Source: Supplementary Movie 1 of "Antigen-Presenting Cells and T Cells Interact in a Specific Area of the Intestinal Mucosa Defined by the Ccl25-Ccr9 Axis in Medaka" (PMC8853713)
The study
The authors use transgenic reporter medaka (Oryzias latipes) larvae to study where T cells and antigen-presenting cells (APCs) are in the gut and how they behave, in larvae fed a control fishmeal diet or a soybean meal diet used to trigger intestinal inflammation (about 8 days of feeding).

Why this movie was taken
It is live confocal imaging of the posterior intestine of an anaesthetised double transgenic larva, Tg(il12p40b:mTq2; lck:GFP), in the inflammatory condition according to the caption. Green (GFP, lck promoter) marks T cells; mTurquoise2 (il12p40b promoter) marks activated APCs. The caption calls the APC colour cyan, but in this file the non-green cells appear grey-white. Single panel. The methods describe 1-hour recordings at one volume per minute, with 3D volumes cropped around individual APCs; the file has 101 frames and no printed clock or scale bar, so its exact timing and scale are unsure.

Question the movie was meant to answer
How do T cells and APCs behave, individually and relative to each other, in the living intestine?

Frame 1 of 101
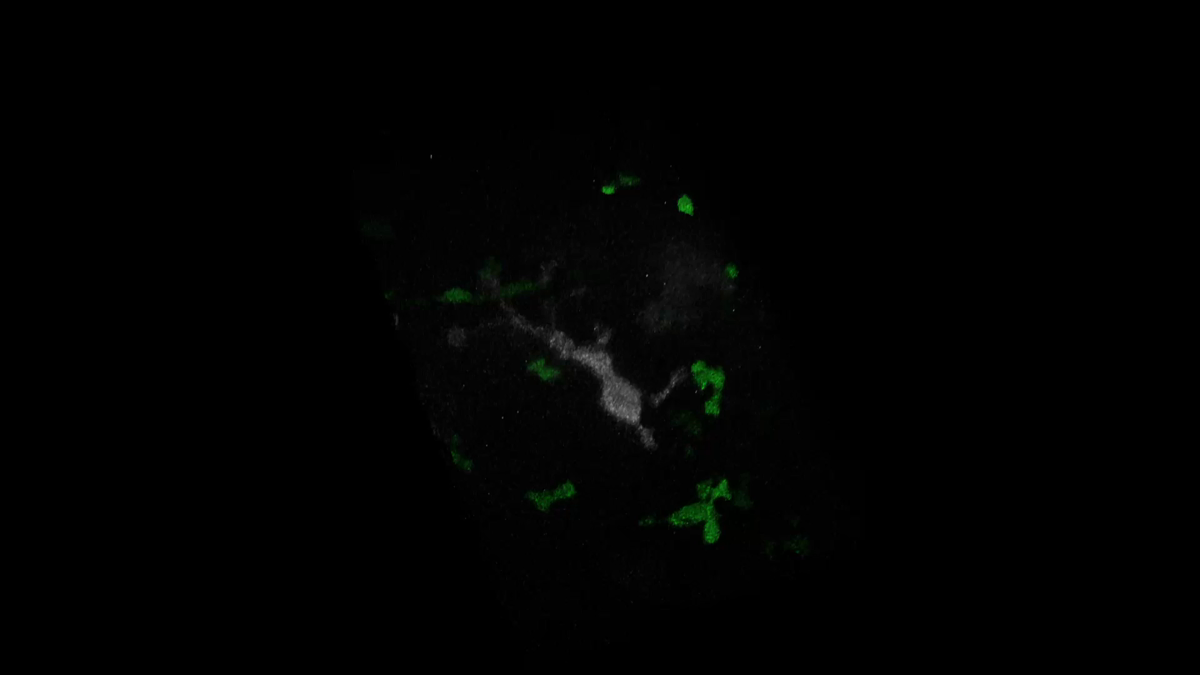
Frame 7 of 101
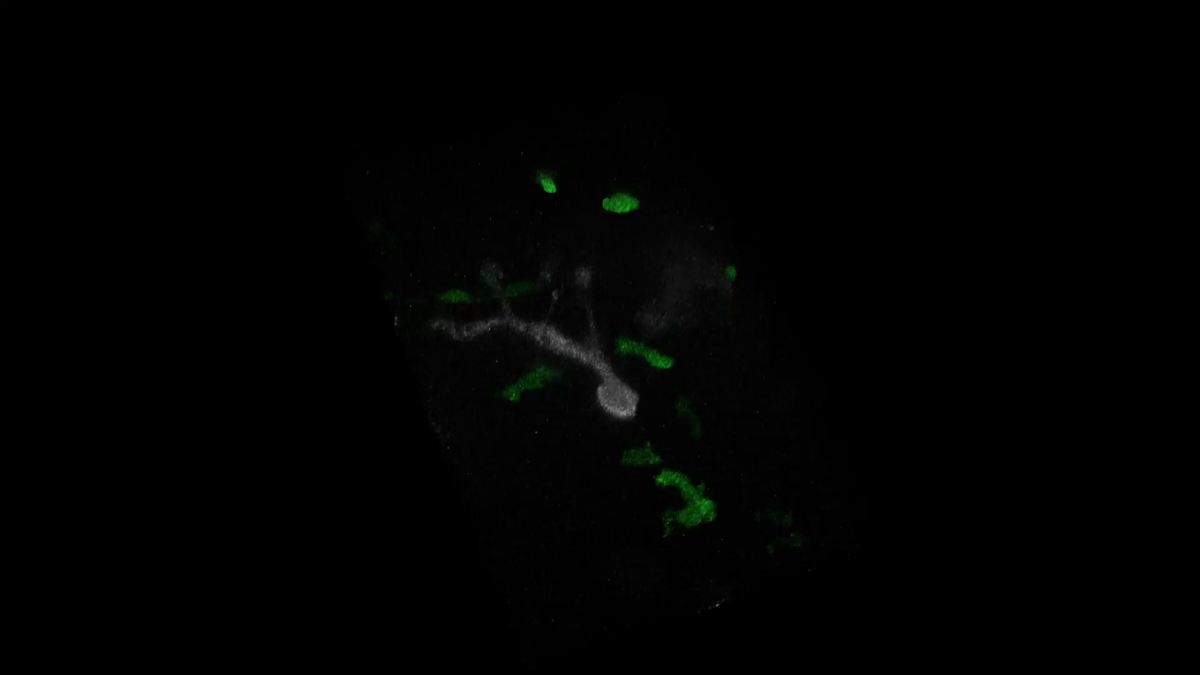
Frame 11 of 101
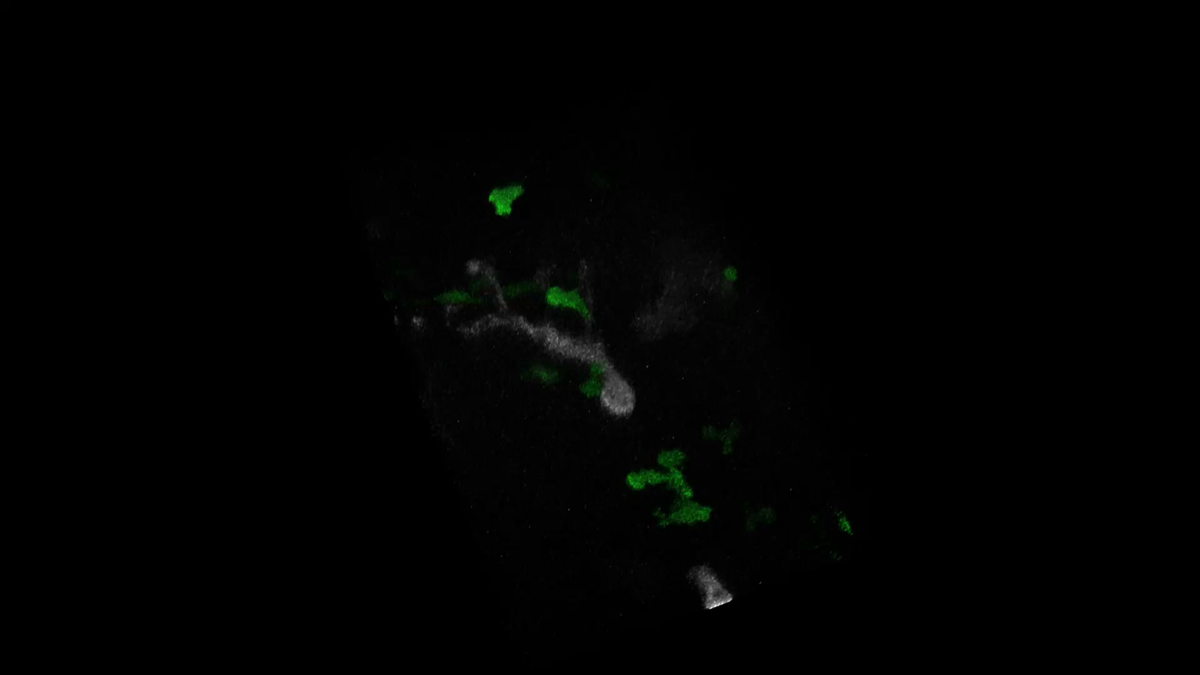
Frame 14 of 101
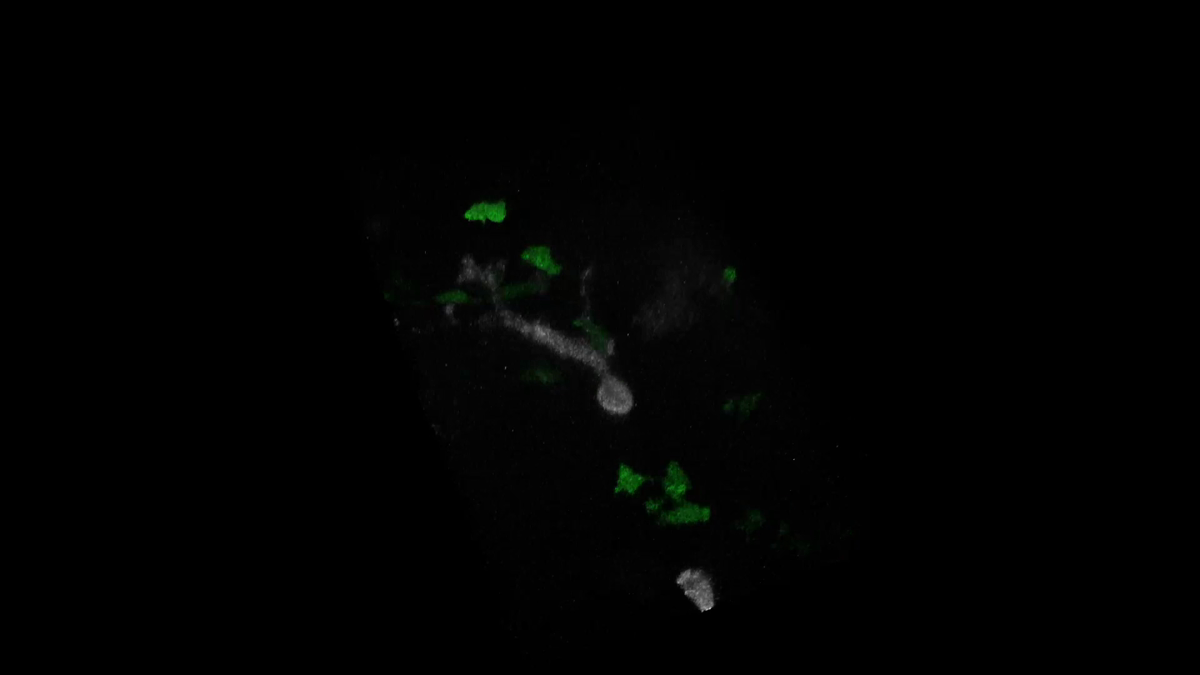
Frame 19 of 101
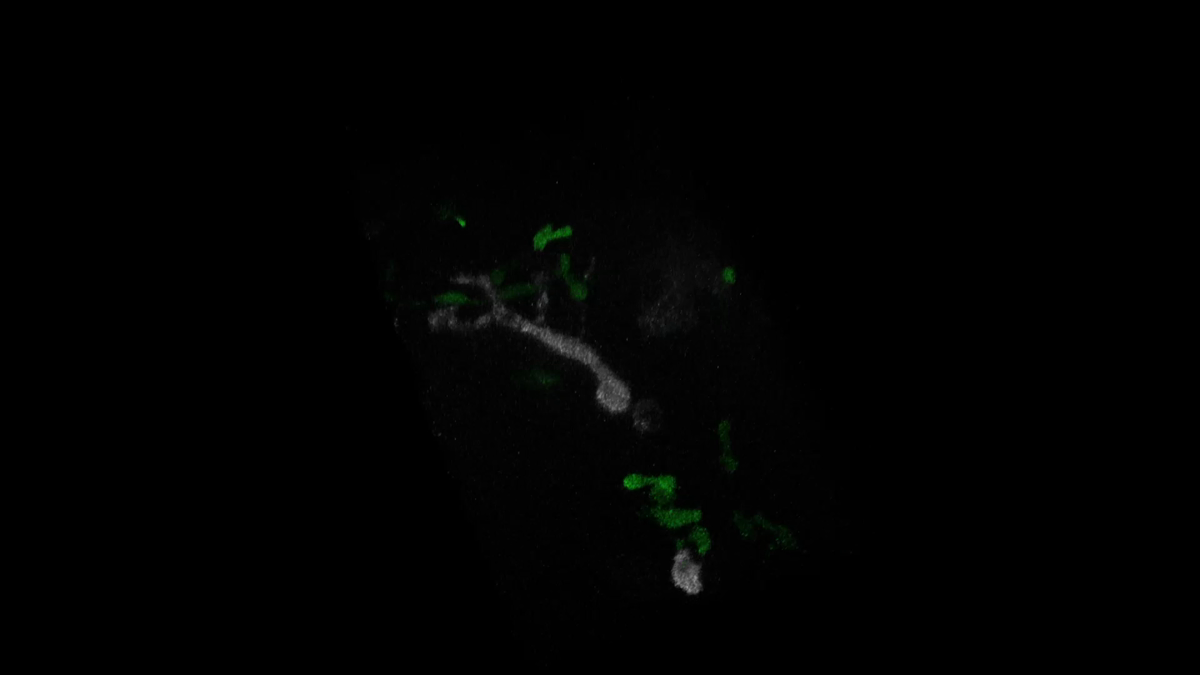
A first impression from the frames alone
The T-cell cluster forms first and the reporter cell comes to it, so this reporter cell did not start the T-cell arrest. Seen: a broad T-cell body sits in nearly the same place from frames 1-21, before any reporter cell is beside it. The compact reporter cell appears at the edge of the volume around frame 9, moves toward the cluster, and stops with its front on the broad T cell by about frames 23-29. Established: in lymph-node imaging, the usual scheme has motile T cells arresting on relatively sessile dendritic cells. Inference: here the order is reversed. A pre-positioned T cell or cluster may attract or capture a motile il12p40b cell, or both may respond to a shared local cue such as an unlabelled cell, antigen or tissue niche. The notes describe the stall but not that the T cells were already settled. Caveat: the broad cell's identity through the crowded cluster is probable, not certain.

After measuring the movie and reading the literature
An antigen-presenting cell crawls to waiting T cells
In one event in one inflamed fish gut, a moving immune reporter cell crawled to a spot already occupied by T cells and stopped there, so within this recording it did not cause the first T cell to stop, although why the two met is unknown.

First, the limits. This is one event (1 of 1 arriving reporter cell) in one projected movie. The tests that would settle cause, namely 3D tracking, more larvae and ablation, cannot be run here, and the chance test that could be run does not support attraction.

In the usual picture a T cell crawls, meets a dendritic cell that hardly moves, and stops. The source paper describes the medaka gut that way: T cells mostly migrated to APCs, and APCs were mostly stationary. This event runs differently.

From the first frame a broad T-cell body lies in the lower volume. A block there was green in at least 99% of frames 1-20 at three thresholds. Its lower edge stayed near y=521-525 in most of those frames while the body shifted sideways. Its five-frame overlap was 0.56, against 0.08 for other T cells. No reporter cell is visible in frames 1-3. Specks cut by the volume boundary appear at 4-7, then a compact cell from frame 8. Once inside, it crossed 41 px in nine frames on an almost straight path, then from frame 30 moved a net 10 px in 71 frames. Drift ran the other way.

The order the first reader saw is real, with corrections. First touch, at frames 19-20, was with a second T cell or bud that came down from the cluster while the reporter extended a thin process. Contact with the broad cell followed at 22-23, so the approach was mutual. The T cells became no stiller after contact, and the projected contact opened by 4.5-6 px in 4 of 82 frames.

What follows is narrow: this reporter cell did not start that T cell's settling during the recording. Another APC may have. The reporter lay at or just beyond the crop edge when first seen, earlier history is missing, and the authors allow unlabelled APCs.

Did the T cells attract it? Moving the reporter by the same distance in every available direction would have touched pre-arrival T cells in 11-27% of directions, and 20-48% using later positions. One event at such odds is weak evidence. The reporter also stayed when green moved from its front to its side, which leans towards a shared site. The paper supplies one, a lamina propria strip near Ccl25b+ cells; applying it here is inference.

Figure 3H prints the separated and joined stages but the paper never says which came first. Motile dendritic cells that stop are known in skin, and foci gathering T and myeloid cells in spleen. What is left as new is arrival order in one event: a modest counter-example worth counting in the raw volumes.

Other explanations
1. The T cells attracted or captured the reporter (about 20%). For: straightness 0.97, front stops at slab edge, process towards the incoming T cell at frame 17. Against: one event; already heading inward when first visible; stayed when T-cell positions changed; no chemokine or calcium readout; chance test not decisive (next).
2. Coincidental meeting of a motile cell in a T-cell-rich volume (about 22%). Displacing the reporter mask by its observed distance in all in-volume directions touched pre-arrival green in 7-12 of 63 directions (frame 23 displacement), 10-14 of 54 (frame 29) and 11-14 of 51 (frame 40), i.e. 11-27%, always the slab. With green as it was after arrival: 30/63, 20/54, 10/51, and 15-18% for uniform placement. No version gives a small enough chance from one event to claim attraction.
3. Projection or crop artefact (about 5%): overlap in a projection does not prove membrane contact. Drift has the wrong sign; T-slab priority does not depend on depth.
4. An earlier reporter cell or an unlabelled APC had already stopped the T cells. Not excluded; compatible with the best explanation. The anchored APC's lower process in frames 1-3 points towards the cluster but does not reach it in projection.

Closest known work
Nearest: PMC8853713 (source, opened): same cells and event, reported as a long contact; arrival order and a moving APC are not described. Left as new: only the order, in one event.
PMC2583051 (opened, passages): dermal dendritic cells crawl continuously and stop within minutes of Leishmania. Same: motile tissue APC that halts. Differs: skin; the stop is at parasites, not settled T cells.
PMC8442869 (opened, passages): memory CD8 T cells arrest in splenic monocyte clusters that form independently of them. Same: a shared focus gathers both. Differs: myeloid cells first.
PMC3063765 (opened, passages): myelomonocytic cells swarm around non-motile dendritic cells in Listeria foci; T cells slow there with antigen-independent and antigen-dependent components. Differs: order and tissue.
PMC11041794 (opened, passages): mouse gut Il10+ T cells move from one CD206+ macrophage to another. Differs: the T cell moves.
PMC12336041 (opened, passages): skin CD4 memory T cells next to macrophages and rare APC clusters; no arrival order in passages read.
PMC3499258, PMC2816696 (search listing only): T-cell chemotaxis to dendritic cells; dendritic-cell recruitment by neutrophil CCL3.
No opened or listed paper showed a live APC walking up to settled T cells in fish gut; searches covered titles and abstracts only.

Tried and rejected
Tissue drift as cause: a persistent spot moves the other way. First landmark search looked in the wrong place, repeated correctly. Reporter centroid before frame 14 not used for speed because the crop cuts the cell. Threshold dependence: same order at three reporter thresholds. Attraction claim rejected: chance 11-27% with pre-arrival green, 20-48% with later green. 'Reporter stabilises the T cells' rejected: overlap does not rise after contact. Nearest-neighbour T-cell steps not used, since cells merge and static objects are included. Absolute speed not given: no scale or clock. The claim of one unbroken T-cell identity through frame 101 was dropped (crowding; stability falls after 63). Searches for APCs moving to T cells gave no direct match.

